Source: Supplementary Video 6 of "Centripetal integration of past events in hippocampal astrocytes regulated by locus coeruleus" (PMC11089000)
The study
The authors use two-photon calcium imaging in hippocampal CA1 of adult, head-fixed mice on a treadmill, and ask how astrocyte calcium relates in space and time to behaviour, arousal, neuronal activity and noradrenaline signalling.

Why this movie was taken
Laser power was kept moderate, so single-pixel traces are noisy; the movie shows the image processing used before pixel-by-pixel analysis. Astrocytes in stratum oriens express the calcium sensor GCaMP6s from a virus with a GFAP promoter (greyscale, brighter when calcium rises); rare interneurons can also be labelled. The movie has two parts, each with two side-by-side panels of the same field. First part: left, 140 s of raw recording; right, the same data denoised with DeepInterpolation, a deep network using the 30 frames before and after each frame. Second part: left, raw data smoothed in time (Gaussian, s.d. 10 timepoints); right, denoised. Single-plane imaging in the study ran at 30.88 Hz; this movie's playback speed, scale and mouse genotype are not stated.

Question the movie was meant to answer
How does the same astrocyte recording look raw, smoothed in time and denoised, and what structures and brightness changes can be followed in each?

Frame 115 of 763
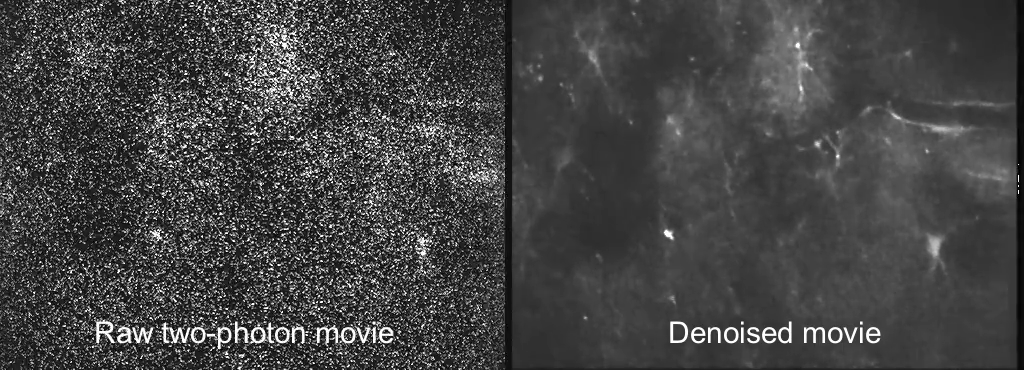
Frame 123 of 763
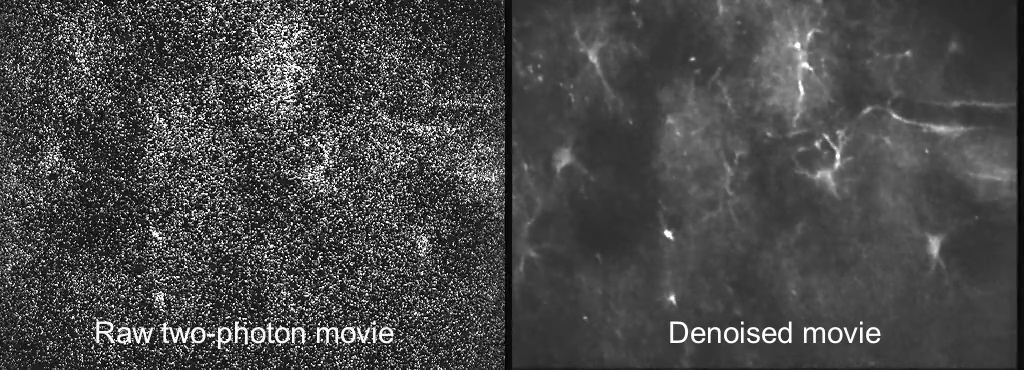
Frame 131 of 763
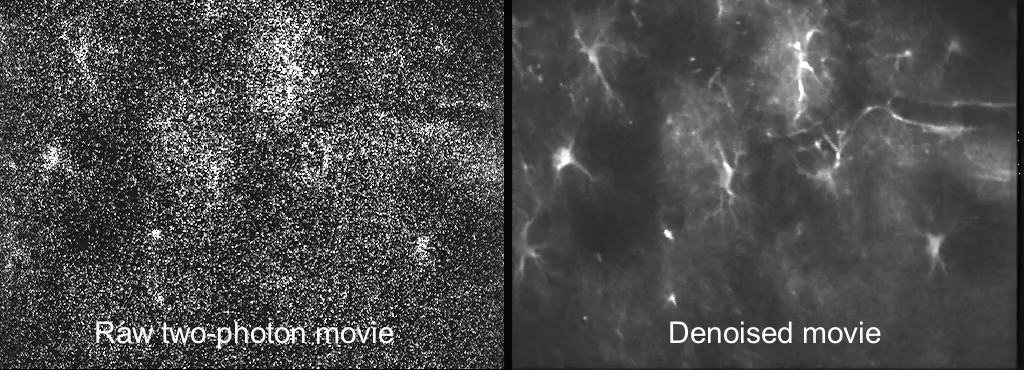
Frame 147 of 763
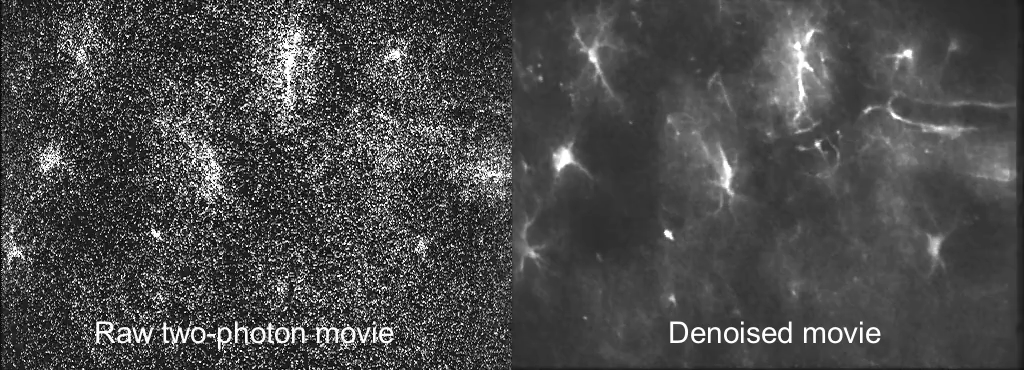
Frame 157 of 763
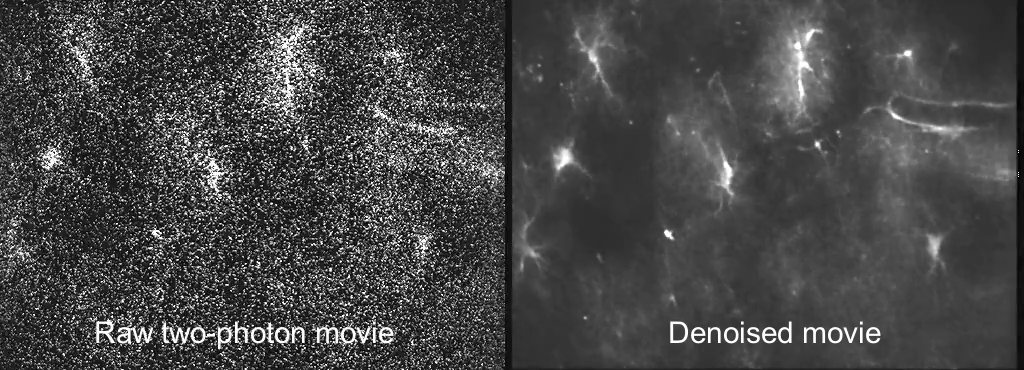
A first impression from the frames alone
One astrocyte acts as a repeat early responder: it joins every event, leads both large rises, and weakens less than its neighbours. Seen: this cell's fork and soma brighten early in both large rises (115-131 and 367-389). They also reactivate alone or nearly alone near 205 and with weak company near 240 (replayed at 546 and 586). In the second rise its soma returns nearly as strongly, while the mid-field and left somata reach less than half their first contrast. Inference: it may have a lower threshold, more receptor, faster store refilling or a local input, so a shared trigger would reveal a stable rank order of excitability. The two shared rises are only about 100 s apart if playback is even, so partial recovery of stores or receptors in the slower cells is possible. Brain movement through focus is the main confound for this thin-branched cell.

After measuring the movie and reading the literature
One star-shaped brain cell responds earlier than neighbours
In one mouse recording, one astrocyte near a blood vessel brightened about 2 to 6 seconds before the seven other traced cells in the first of two large calcium events and faded less in the second; the paper already marks this cell as not delayed, and why it faded less is unknown.

The causal part of this finding cannot be tested here: there is no structural marker, z-stack or behavioural trace, and only two large events. My own first explanation for the weaker attenuation also failed its test.

What is seen is one cell. In the first event its soma reaches half height before 7 of 7 other traced cells, by 1.6 to 5.7 s; in the second it clearly leads 4 of 7 and is matched or preceded by the other three. The field average is as early, and one neighbour ties it at a lower threshold. So it is an early cell body among late ones, not the leader of the field. Its delay to the field mean is -2.1 s; six of seven others sit at +2.4 to +3.4 s, one near zero.

Its second rise is 75% of the first, against 19-47% in 7 of 7 others, and 73% after local background subtraction. Raw and smoothed panels agree. It also responds near 205 while 7 of 7 others scarcely rise. Near 240 and 325, however, another cell responds more strongly in relative terms.

Why it weakens less is open. I expected early regions to be spared when the trigger is smaller. They are not: the ratio is flat near 0.40-0.47 across delay bins, and 0 of 75 other bright tiles are both early and resistant. In the two other movies measured, early onset did not predict weaker attenuation in any of four weak events, although onset order itself repeats under locus coeruleus stimulation. The neighbouring vessel strand also keeps its response, which points to something local: focus change or local input. Displacement swings hard as the second event starts. Matched frames still give 0.68 for the soma, but only eight match, and part of the cell drops to 0.45.

The timing is already in the paper. Extended Data Fig. 4g shows this field with a green arrowhead on this cell, described as a soma not activated with delay. The text notes such heterogeneity, and Fig. 6 and Extended Data Fig. 8 show variable somatic activation. By shape, the mid-field comparison cell resembles the paper's showcase of slow inward propagation, described as not representative, so the contrast with it is flattering.

What is left is one cell's amplitude ratio across one pair of events. A stable excitability ranking, receptor level or store refilling is untested, and no class of early resistant cells is supported.

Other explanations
For the weaker attenuation:
1. Motion or tilt through focus, about 35%. For: displacement swings from about +6 to -9 px near frame 365, as fork and strand top jump +37 and +46; slow correlation with displacement -0.63 for strand top, -0.32 to -0.36 here; the lower-right constant cell dips at the same time; ring ratio falls with matching. Against: soma and fork stay 0.68-0.75 when matched and fast coupling is weak (-0.09 to -0.14); rise near 205 occurs with only modest displacement.
2. Real local input to this corner, about 30%. For: strand and cell share high ratios; lone response near 205. Against: strand is late (+3.5 s) and no input was measured.
3. Intrinsic excitability, receptor or store refilling, about 25%. For: onset order repeats under LC stimulation in another movie. Against: early does not predict weak attenuation in either movie or in this field. Untested mechanism.
4. Gliapil-like early phase spared by a weak trigger, about 5%; contradicted by a check.
5. Denoising, below 3%: smoothed and raw panels agree.
6. Not an astrocyte, about 3%: the paper's legend calls it an astrocytic soma.
For the timing: motion about 3%; threshold choice matters against TOP centre at 20%.

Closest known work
Nearest: PMC11089000 (opened, source): same field, same cell flagged as non-delayed. Left as new: only that this 1 cell weakens less in 1 pair of events, cause unknown.
PMC10278990 (opened by passages): locomotion, mouse somatosensory cortex; soma follows processes by 4.7 s [2.3-8.9], n = 53, not explained by cell size. Same: wide spread of soma delay. Differs: cortex, no repeat-event order or per-cell attenuation in the passages read.
PMC11062919 (opened by passages): cortical astrocytes differ in response to transmitter uncaging. Differs: no arousal-event order in the passages read.
PMC10089924, PMC9352348: search abstracts only, not opened; no claim about per-cell order.

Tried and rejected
Gliapil-like explanation of the weak attenuation: tested by delay bin, contradicted. Early means resistant: across large patches rho 0.38, p 0.18, sign opposite; other movies 0 of 4 weak events. Event-to-event onset order over 14 patches in this movie: rho 0.37, p 0.19. Lateral drift: residual at most 0.1 px. Local background as cause of the ratio: subtraction leaves 0.73, though the soma's own surround also has a high ratio, 0.89, and the fork's 0.48. Frame-noise z-scores of a check are not used because denoised frames are smoothed. Second half of the video is a replay, not a repeat.

